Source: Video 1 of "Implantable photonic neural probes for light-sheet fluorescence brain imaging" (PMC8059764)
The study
The authors build thin silicon probes that are inserted into brain tissue and emit flat sheets of 488 nm light from gratings on their shanks. Fluorescence is collected by a microscope above the tissue. They test the probes in beads, fixed tissue, living slices and anaesthetised mice, comparing them with ordinary epi-illumination.

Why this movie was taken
It is the light-sheet sample from the living-slice test; a separate movie shows epi-illumination. The 450 µm slice, from a Thy1-GCaMP6s mouse, is imaged in the auditory cortex and perfused with 4-aminopyridine to make neurons hyperexcitable. GCaMP6s is a calcium sensor, brighter when calcium rises; shown in greyscale. Sheet 5 of Probe 2, about 60 µm below the slice surface, comes from four gratings on two adjacent shanks. Single panel, 20× objective, 100 ms exposures. Playback is accelerated 5×; many file frames are repeats, so the exact time per frame is unsure. No clock or scale bar.

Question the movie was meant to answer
Under probe light-sheet illumination, can individual neurons be seen, and does their calcium signal change over time?

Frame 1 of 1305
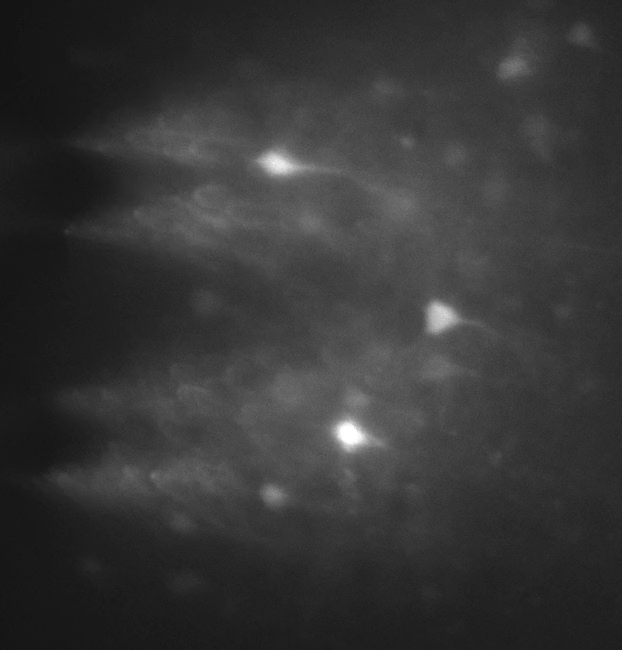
The system is a living network of excitatory neurons in auditory cortex. Thy1 drives GCaMP6s mainly in pyramidal cells, which gather synaptic input on their dendrites and fire spikes; each spike opens voltage-gated calcium channels, and the calcium that enters brightens the sensor. GCaMP6s decays over a second or so, so it reports bursts better than single spikes. 4-aminopyridine blocks potassium channels that normally repolarise the membrane, prolonging spikes and boosting transmitter release. In other cortical slices it raises synaptic activity and produces rhythmic, synchronised oscillations that depend partly on GABA release; full seizure-like discharges may need additional loss of inhibition (PMC7099654). So the test is whether cells brighten, and whether they do so together.

At this moment three neurons stand out, each with a compact or triangular soma and a tapering process, probably the apical dendrite. These processes point roughly the same way, away from the probe, as expected of aligned pyramidal cells. Fainter somata and diffuse neuropil fluorescence surround them, so many labelled cells are probably at low calcium, weakly expressing or outside the sheet. The four streaks of brighter neuropil follow the light leaving the gratings, not local activity. One frame cannot separate spiking from high expression or the sustained calcium load of a slice-damaged cell; only changes over time can.

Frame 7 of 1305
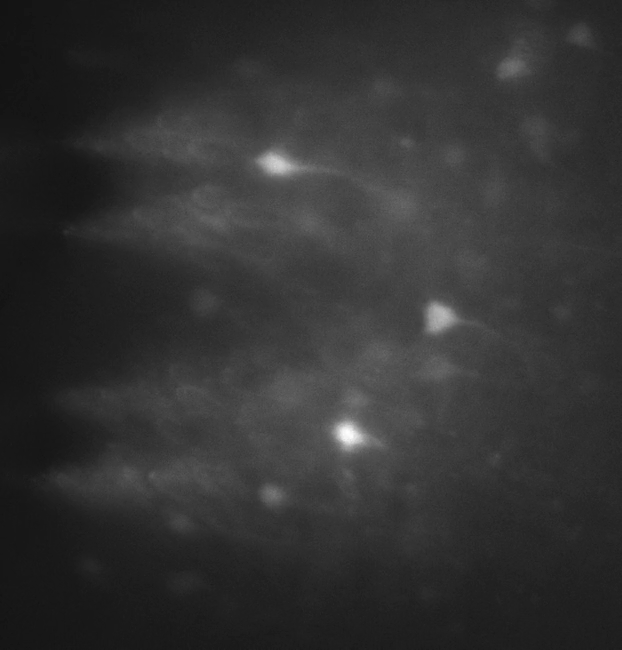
The network appears to be coming down from a shared rise in calcium that began before the movie did. Fluorescence falls step by step in the diffuse neuropil and in all three prominent neurons. The upper and triangular somata each lose about a sixth of their signal above the surrounding tissue. The lower one also loses part of its very bright core, though that core starts beyond the display's range, so its true loss is hidden. No cell clearly brightens.

Neuropil signal pools many fine dendrites and axons, so its fall would fit the end of a synchronous discharge, as pumps and exchangers clear calcium and GCaMP6s slowly releases it. Early photobleaching or settling light could also dim many structures together, and the nearly equal loss in two separate neurons fits those as well as calcium clearance. Only a later re-brightening would establish activity.

One refinement to the first note: the light sets where the streaks lie, but their brightness may also carry neuropil calcium.

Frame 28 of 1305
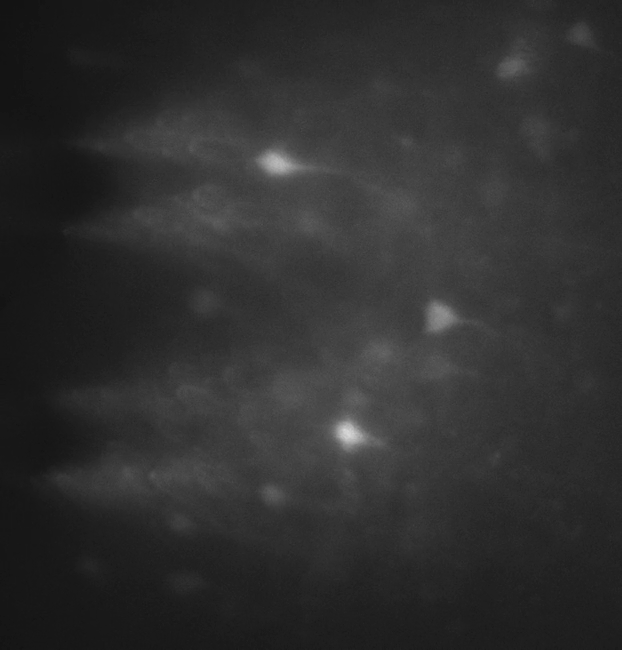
The network keeps settling toward lower calcium, but one neuron now breaks from the trend. A faint soma between the triangular neuron and the very bright lower one brightens through most of the interval and stays more distinct, while the neuropil around it ends dimmer. Bleaching cannot brighten a cell, and a light change should affect its neighbours similarly, so this is the first good sign of cell-specific activity. It probably fired a short burst, with GCaMP6s's slow decay holding the signal; its blurred outline suggests it lies partly outside the sheet.

Several other faint somata fade, and the three prominent neurons end dimmer, but not equally: the triangular cell loses about a third of its signal above the surrounding tissue and the upper one only about a tenth, although the two had dimmed alike before. That mismatch suggests calcium is falling in the triangular cell on top of any bleaching. Calcium clearance after a shared discharge still fits the broader decline. One cell rising alone shows that activity need not be synchronous here, but not yet whether 4-aminopyridine is driving network-wide events.

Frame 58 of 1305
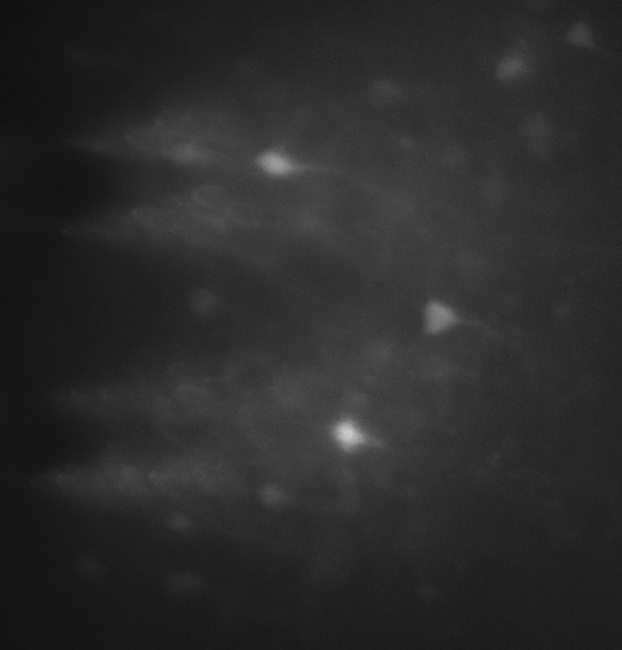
Activity is now passing through individual neurons at different times, while the shared calcium level keeps easing down. A soma within the uppermost light path, on the probe side of the upper bright neuron, lights up at the very start of the interval, climbs from almost nothing to a plateau within about a dozen frames, and holds it. Another faint soma, farther from the probe and above the upper neuron, brightens more slowly over the first half. The surrounding neuropil falls meanwhile, so stronger illumination cannot explain either; both cells probably fired locally.

The faint soma that brightened last time keeps its signal for the first half, then fades back toward the neuropil, completing a rise and fall that fits a burst followed by calcium clearance and slow GCaMP6s decay.

The upper neuron loses about a fifth of its soma signal, and its apical process fades by more. The triangular and lower neurons hold nearly steady, so none of the three shows a clear rise. Their brightness may reflect high expression or sustained calcium more than current firing. 4-aminopyridine may be promoting these scattered bursts, but without an untreated comparison they could be spontaneous, and no network-wide discharge has yet appeared.

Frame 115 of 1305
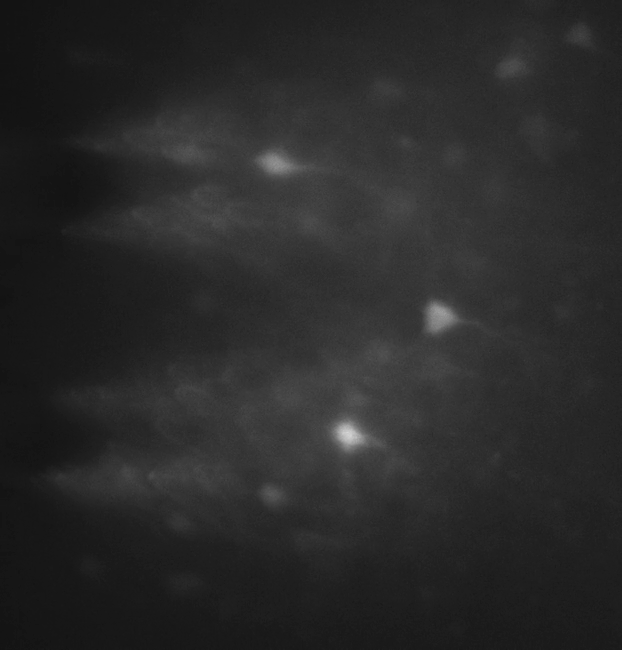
Firing keeps shifting from cell to cell, with no network-wide discharge. The small soma just above the lower bright neuron sinks almost into the neuropil over the first half, then regains its full signal, so its quiet spell was probably a pause between bouts of firing. A soma lying between the two pairs of light paths does the opposite: it holds steady, then fades to less than half in the second half, as expected when spiking stops and calcium is cleared.

Two faint somata near the course of the upper neuron's apical dendrite become more distinct early and stay so; their signal probably reflects bursts or continued firing. The soma on the probe side of the upper neuron remains lit.

The triangular neuron brightens by about two fifths over most of the interval, with a clearer apical process, then eases slightly, and the lower bright neuron rises by a smaller fraction late on. Neuropil brightness does not rise with them, so a calcium rise in these cells is more likely than stronger light. The triangular cell is therefore not simply bleaching downward. Opposite changes in different cells argue against a uniform light change, while leaving 4-aminopyridine's contribution unresolved.

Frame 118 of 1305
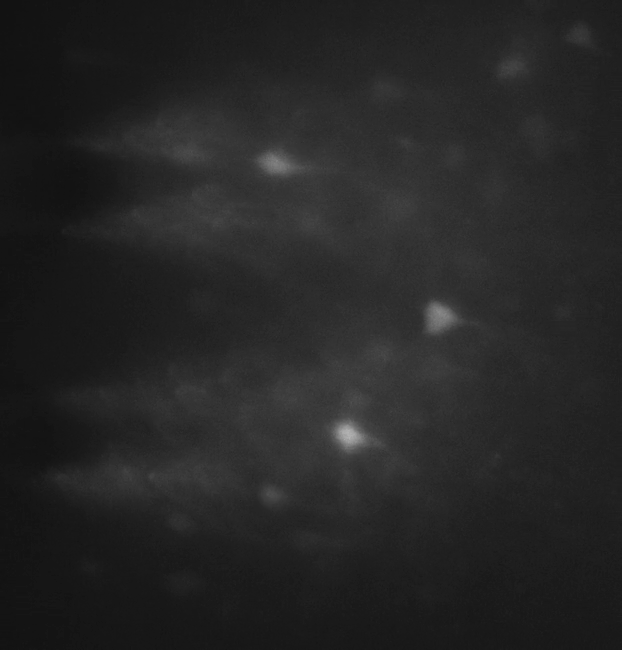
No neuron shows a separate calcium event in this very short interval. The bright somata, faint somata and neuropil all dim slightly together, while the two far somata beyond the upper bright neuron stay distinct, as expected if GCaMP6s is still holding signal from earlier bursts or the cells are still firing.

A shared fall in calcium could dim many structures, but cells with different recent activity would be expected to decay by different amounts. A similar small loss almost everywhere is more simply explained by a slight change in light or video encoding, so it is not good evidence that a network discharge has ended.

The triangular neuron's apical process also becomes less distinct within these few frames, as do fine neuropil details, so its earlier clarity should not be counted as evidence of raised dendritic calcium. The case for activity still rests on cells changing independently.

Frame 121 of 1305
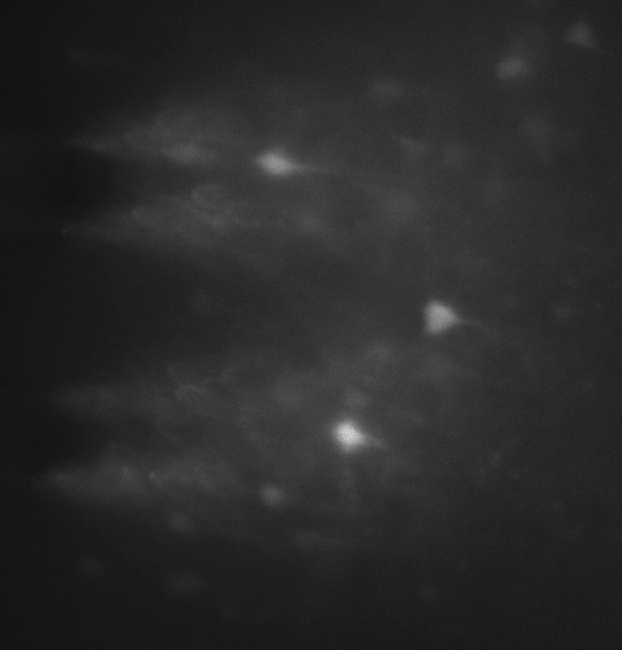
No neuron starts or ends a calcium event in this very short interval. The neuropil and every visible soma brighten together across the illuminated tissue, including the darker gap between the two pairs of light paths, and return to the level they held just before the last brief dip.

A shared volley could brighten neuropil, which pools many fine processes, and GCaMP6s can begin to respond within a few hundred milliseconds. But the gain is about the same fraction in neuropil and in cells with different recent activity, the rise goes no higher than the earlier level, and the triangular neuron's apical process and fine neuropil texture sharpen at the same time. A momentary loss and return of light is therefore the better explanation, and this is not a sign of the synchrony expected under 4-aminopyridine.

The soma between the two pairs of light paths is the exception: it does not regain signal with the others, so its calcium is probably still clearing.

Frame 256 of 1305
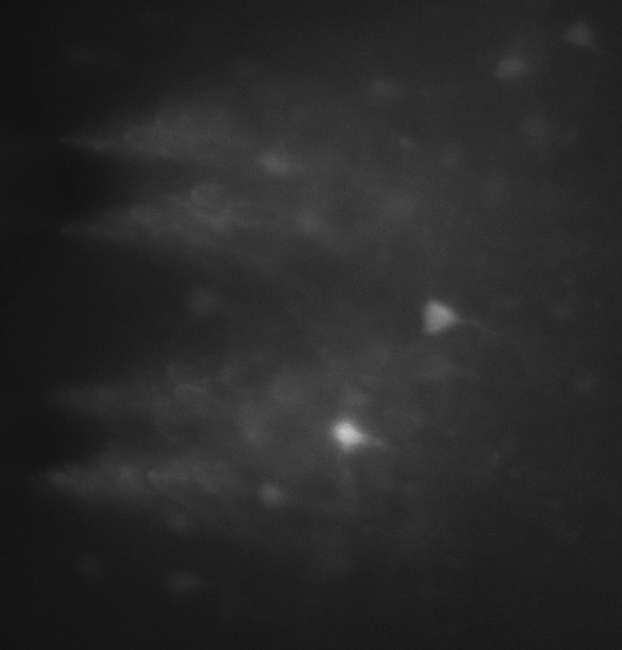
The upper bright neuron drops out of its high-calcium state, the largest single-cell change so far. It holds most of its signal for about two-thirds of the interval, surges briefly, then fades almost to neuropil level, and its apical process disappears. Sustained or repeated firing probably kept calcium high until spiking stopped, letting pumps and exchangers clear calcium while GCaMP6s released it. The triangular and lower bright neurons keep most of their signal and the nearby neuropil changes little, so bleaching, a light change or a focus shift is unlikely. Sensor loss from a dying cell remains possible; re-brightening would rule it out.

This corrects my earlier suggestion that high expression might explain this neuron's brightness: most of it depended on calcium unless the sensor itself was lost.

The soma beside it on the probe side faded earlier. The soma between the pairs of light paths sinks fully, then reappears midway and persists, probably from renewed firing. A diffuse soma on the probe side of the lower bright neuron also lights up out of plain neuropil, about a quarter of the way through, and stays lit. Cells thus start and stop at different times, and activity remains asynchronous.

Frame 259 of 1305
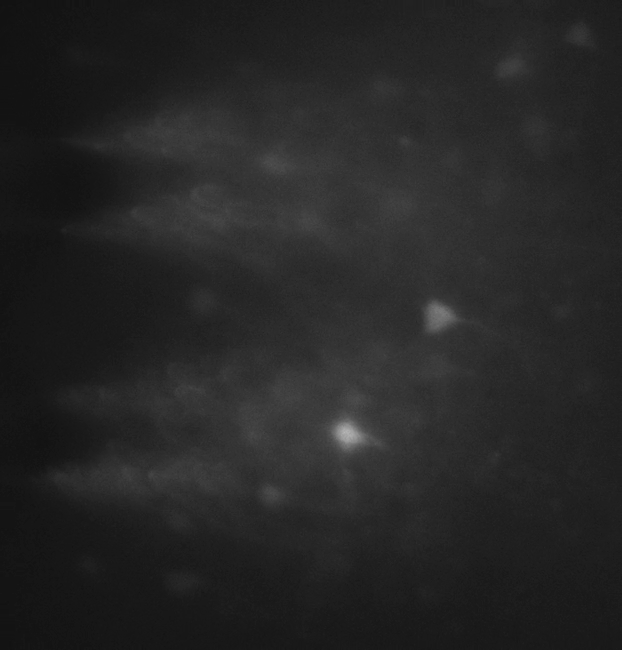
No neuron starts or ends a calcium event in this very short interval. The upper neuron that lost its signal has not re-brightened, so its calcium probably remains low. That leaves both a pause in firing and loss of the sensor from a dying cell open. The triangular neuron, the lower bright neuron and the soma between the pairs of light paths persist, while one of the two faint somata near the upper neuron's dendrite is now barely visible.

The neuropil and several somata, including the lower bright neuron's core, dim slightly together. As with the earlier brief dip, such a small shared loss across cells with different recent activity is better explained by flicker in light or video encoding than by calcium clearance. GCaMP6s's slow release would also leave little time for a real decline. The pattern of bright and faint cells therefore adds no evidence for a synchronous discharge.

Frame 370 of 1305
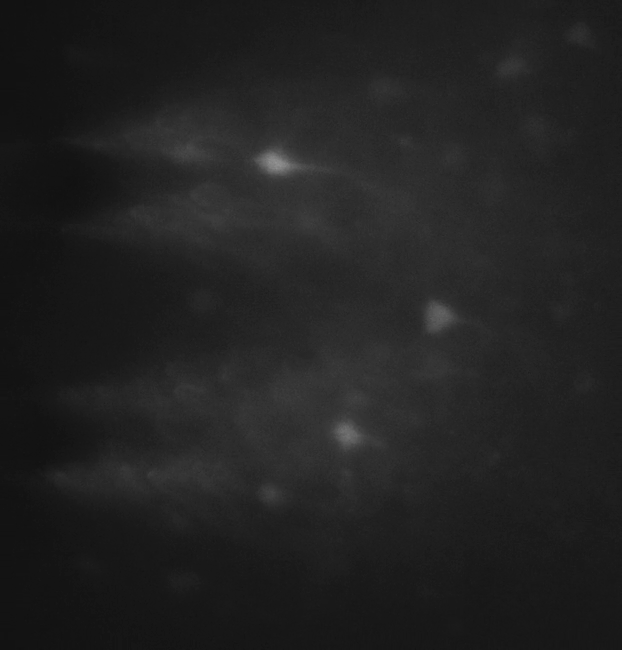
The upper neuron fires again: its soma, which had faded almost into the neuropil, regains a strong calcium signal within a short part of the interval, and a long stretch of its apical process lights up with it. This re-brightening rules out sensor loss from a dying cell, so the earlier fade was a pause in activity. The process actually leads: it becomes visible while the soma is still dim and reaches half its peak about five frames sooner. Back-propagating spikes or synaptic input probably opened calcium channels in the thin dendrite, where a given influx raises calcium quickly; in other cortical pyramidal cells GCaMP6s signals also rise and decay more slowly in the soma than in the dendrites (PMC6974354). By the end the distal process is fading while the soma stays bright.

The soma on its probe side brightens again slightly earlier. The two may share input or be connected, but one such sequence cannot show that.

The lower bright neuron loses about a quarter of its signal as the upper one lights up, and the triangular neuron dims later, while the neuropil hardly changes, so falling calcium in each cell is likely. A further drop shared by everything at the very end is probably a light change. Activity remains local, without a network-wide discharge.

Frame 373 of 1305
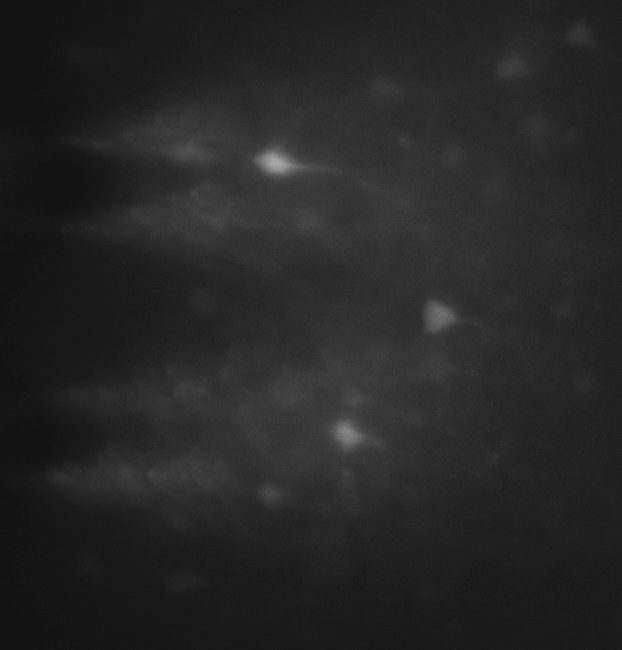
The upper neuron stays in its high-calcium state after re-firing. Its soma brightens, but the triangular and lower bright neurons, the faint somata and the neuropil all brighten by a similar fraction, even in the dim gap between the two pairs of light paths. A shared synaptic volley could lift many processes at once. However, cells with different recent activity change in step and fine detail sharpens everywhere, so recovery from a flicker in light or video encoding is more likely, as in the earlier dips and recoveries. Nothing here shows renewed firing in the lower bright neuron.

The upper neuron's distal apical process becomes traceable again as the light recovers, but it remains weaker than at its peak while the soma is fully bright. The flicker therefore exaggerated the dendrite's fading without creating it, and earlier dendritic decline remains likely.

The soma between the pairs of light paths does not share the recovery, so its calcium has probably begun to fall.

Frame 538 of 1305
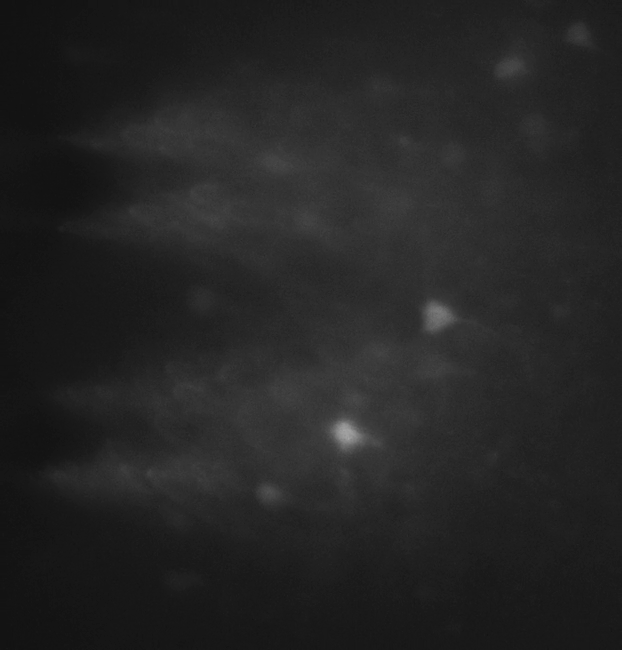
The upper neuron completes a second active episode. Its soma holds a high calcium signal early on, declines gradually, then loses most of the rest late in the interval, ending near neuropil level as it did before. Spiking probably thinned out and then stopped, leaving calcium to be cleared. The distal apical process falls to about a third of its peak while the soma is still fully bright. Because each part is compared with its own peak, this is more than a thin process sinking into background: the dendrite may clear calcium faster, or thinning spikes may stop invading it. In other pyramidal cells low-frequency back-propagating spikes attenuate before the distal dendrite (PMC6974354). The soma on its probe side fades slightly before the upper soma drops. The two cells have now risen and fallen at roughly similar times, hinting at shared input without showing a connection.

The lower bright neuron regains much of its signal early and keeps it, so its previous dimming was at least partly reversible calcium. The triangular neuron also brightens by about half, later, then eases back, while neuropil hardly changes; it too varies, only slowly. The soma between the pairs of light paths goes dark and returns. A far soma beyond the upper neuron dims midway, then brightens. No network-wide discharge appears.

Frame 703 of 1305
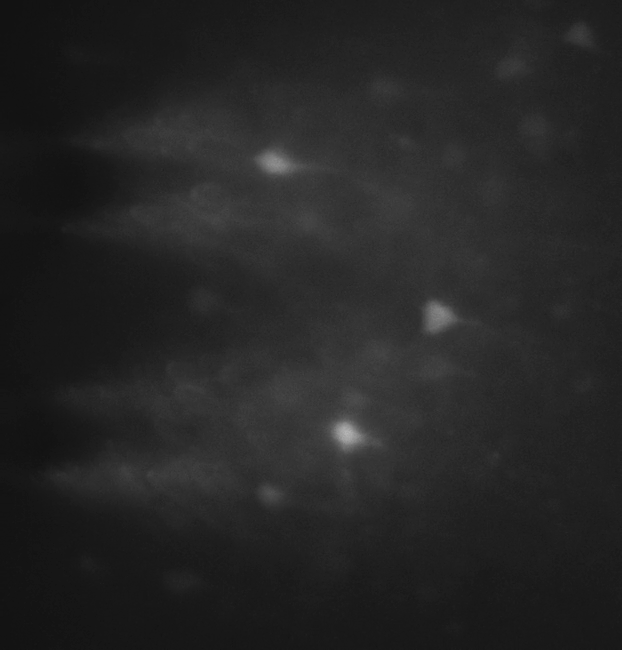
The upper neuron enters a third active episode, and the soma on its probe side again leads. That neighbour brightens while the upper neuron is still near neuropil level, this time well ahead; the upper neuron's apical process and soma then light up. The neighbour fades as the upper neuron stays bright. A repeat of this order strengthens the case for shared input or a synaptic link, though the lead is much longer than before, which argues against a simple direct trigger, and the neighbour's activity is clearly shorter.

The process again reaches half its peak several frames before the soma. A thin dendrite has much membrane for its volume, so a few back-propagating spikes or local synaptic input could raise its calcium quickly. Distal signal later falls to about a third of its early peak while the soma declines only slightly, probably reflecting continued but thinning firing.

The soma between the pairs of light paths fades, then returns fully. The small soma just above the lower bright neuron also drops out and returns, and the nearer of the two brightest somata farthest from the probe dims. The triangular neuron dips and recovers and the lower bright neuron holds, so this remains local bursting, without a network-wide discharge.

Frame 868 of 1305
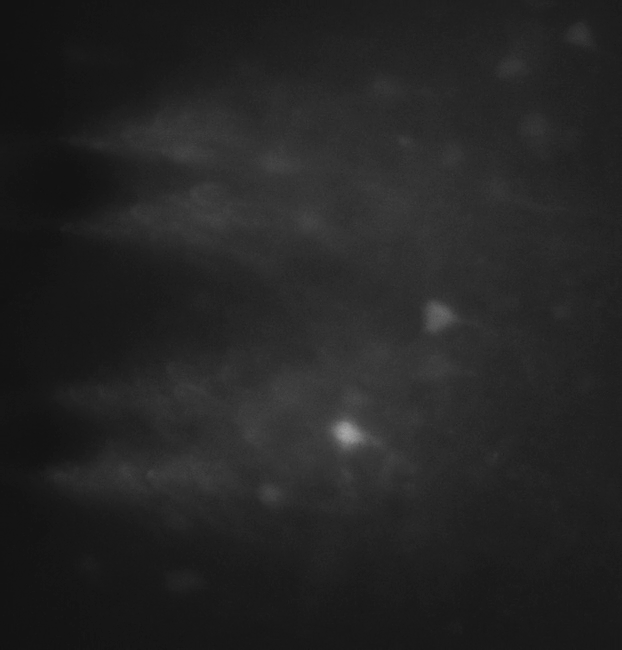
The upper neuron ends its third active episode the same way as the first two: its soma declines only slowly for most of the interval, then drops nearly to neuropil level late on, and its apical process vanishes. This repeated slow decline and abrupt end suggests sustained firing that thins and then stops, perhaps as adaptation or falling input ends it, letting calcium clear.

The soma on its probe side brightens again, but this time well after the upper neuron was already active, and it stays lit after the upper neuron has gone dark, beginning to fade only at the end. That weakens my earlier case for a fixed order with this cell leading, and for a shared ending. A diffuse soma on the probe side of the lower bright neuron lights up at nearly the same moment as this neighbour.

The soma between the pairs of light paths fades along with the upper neuron, and the triangular and lower bright neurons both dip then, with little change in neuropil. The lower one recovers and the triangular one only partly. This could be a brief shared loss of drive in four cells, but one coincidence does not establish a linked group. The small soma just above the lower bright neuron fades and later reappears, probably firing again. The network as a whole remains asynchronous.

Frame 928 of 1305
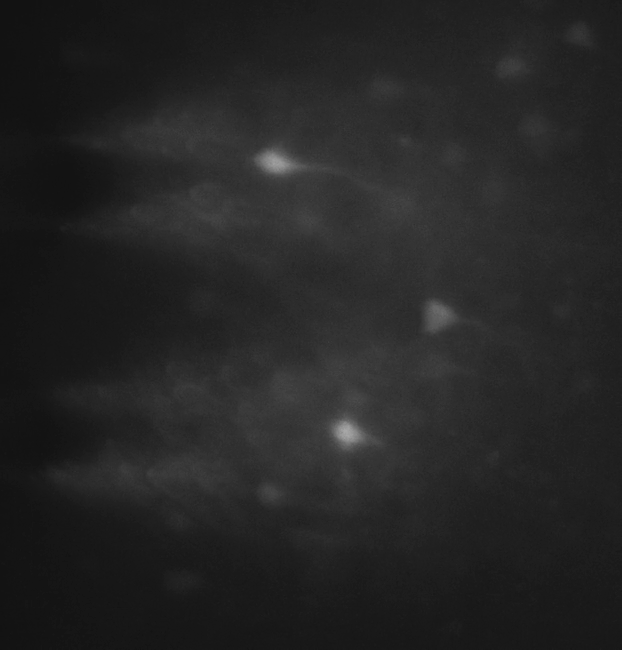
The upper neuron fires a fourth time, after a pause only about two-thirds as long as its previous two. It stays near neuropil level at first, then its soma and apical process light up. The process again reaches half its peak several frames before the soma, which climbs in steps to a bright plateau, consistent with calcium from successive spikes outpacing clearance while GCaMP6s responds slowly. Repetition of this order supports early dendritic calcium entry by back-propagating spikes or synaptic input.

The soma on its probe side does not brighten beforehand; it finishes fading as the upper neuron lights up. That cell is therefore not needed to start a burst, which further weakens the proposed link; intrinsic excitability heightened by 4-aminopyridine, or other inputs, could suffice.

Farther from the probe, another neuron's thin process becomes clearer just before this rise, then fades, probably a brief separate event. The soma between the pairs of light paths begins to brighten again at the very end. The triangular and lower bright somata hold nearly steady and the neuropil does not rise, so this is again single-cell bursting rather than a network discharge.

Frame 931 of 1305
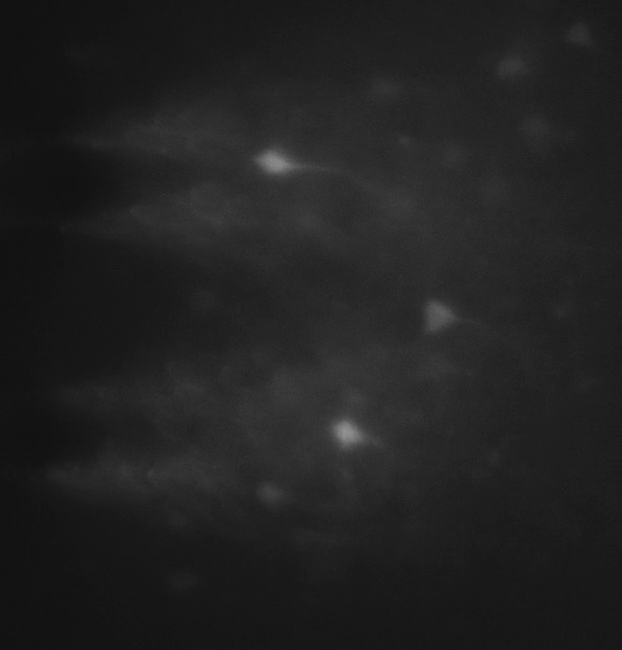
The upper neuron stays in its fourth active episode in this very short interval: its soma remains far above neuropil level and the near part of its apical process is still traceable, so calcium is either still entering with each spike or being held in view by GCaMP6s's slow release.

That soma dims slightly, but so do the triangular and lower bright neurons, most faint somata and the neuropil, even in the dim gap between the two pairs of light paths. Cells with such different recent activity should not lose calcium in step, so flicker in light or video encoding is the likelier cause, as in the earlier brief dips. The one exception is the soma between the pairs of light paths, which had just begun to brighten and holds its signal, so its calcium is probably still rising under the dimmer light.

The far part of the upper neuron's process and the fine neuropil texture soften together, so this is not evidence of dendritic clearance. The burst's duration, and whether it again ends abruptly, remain open.

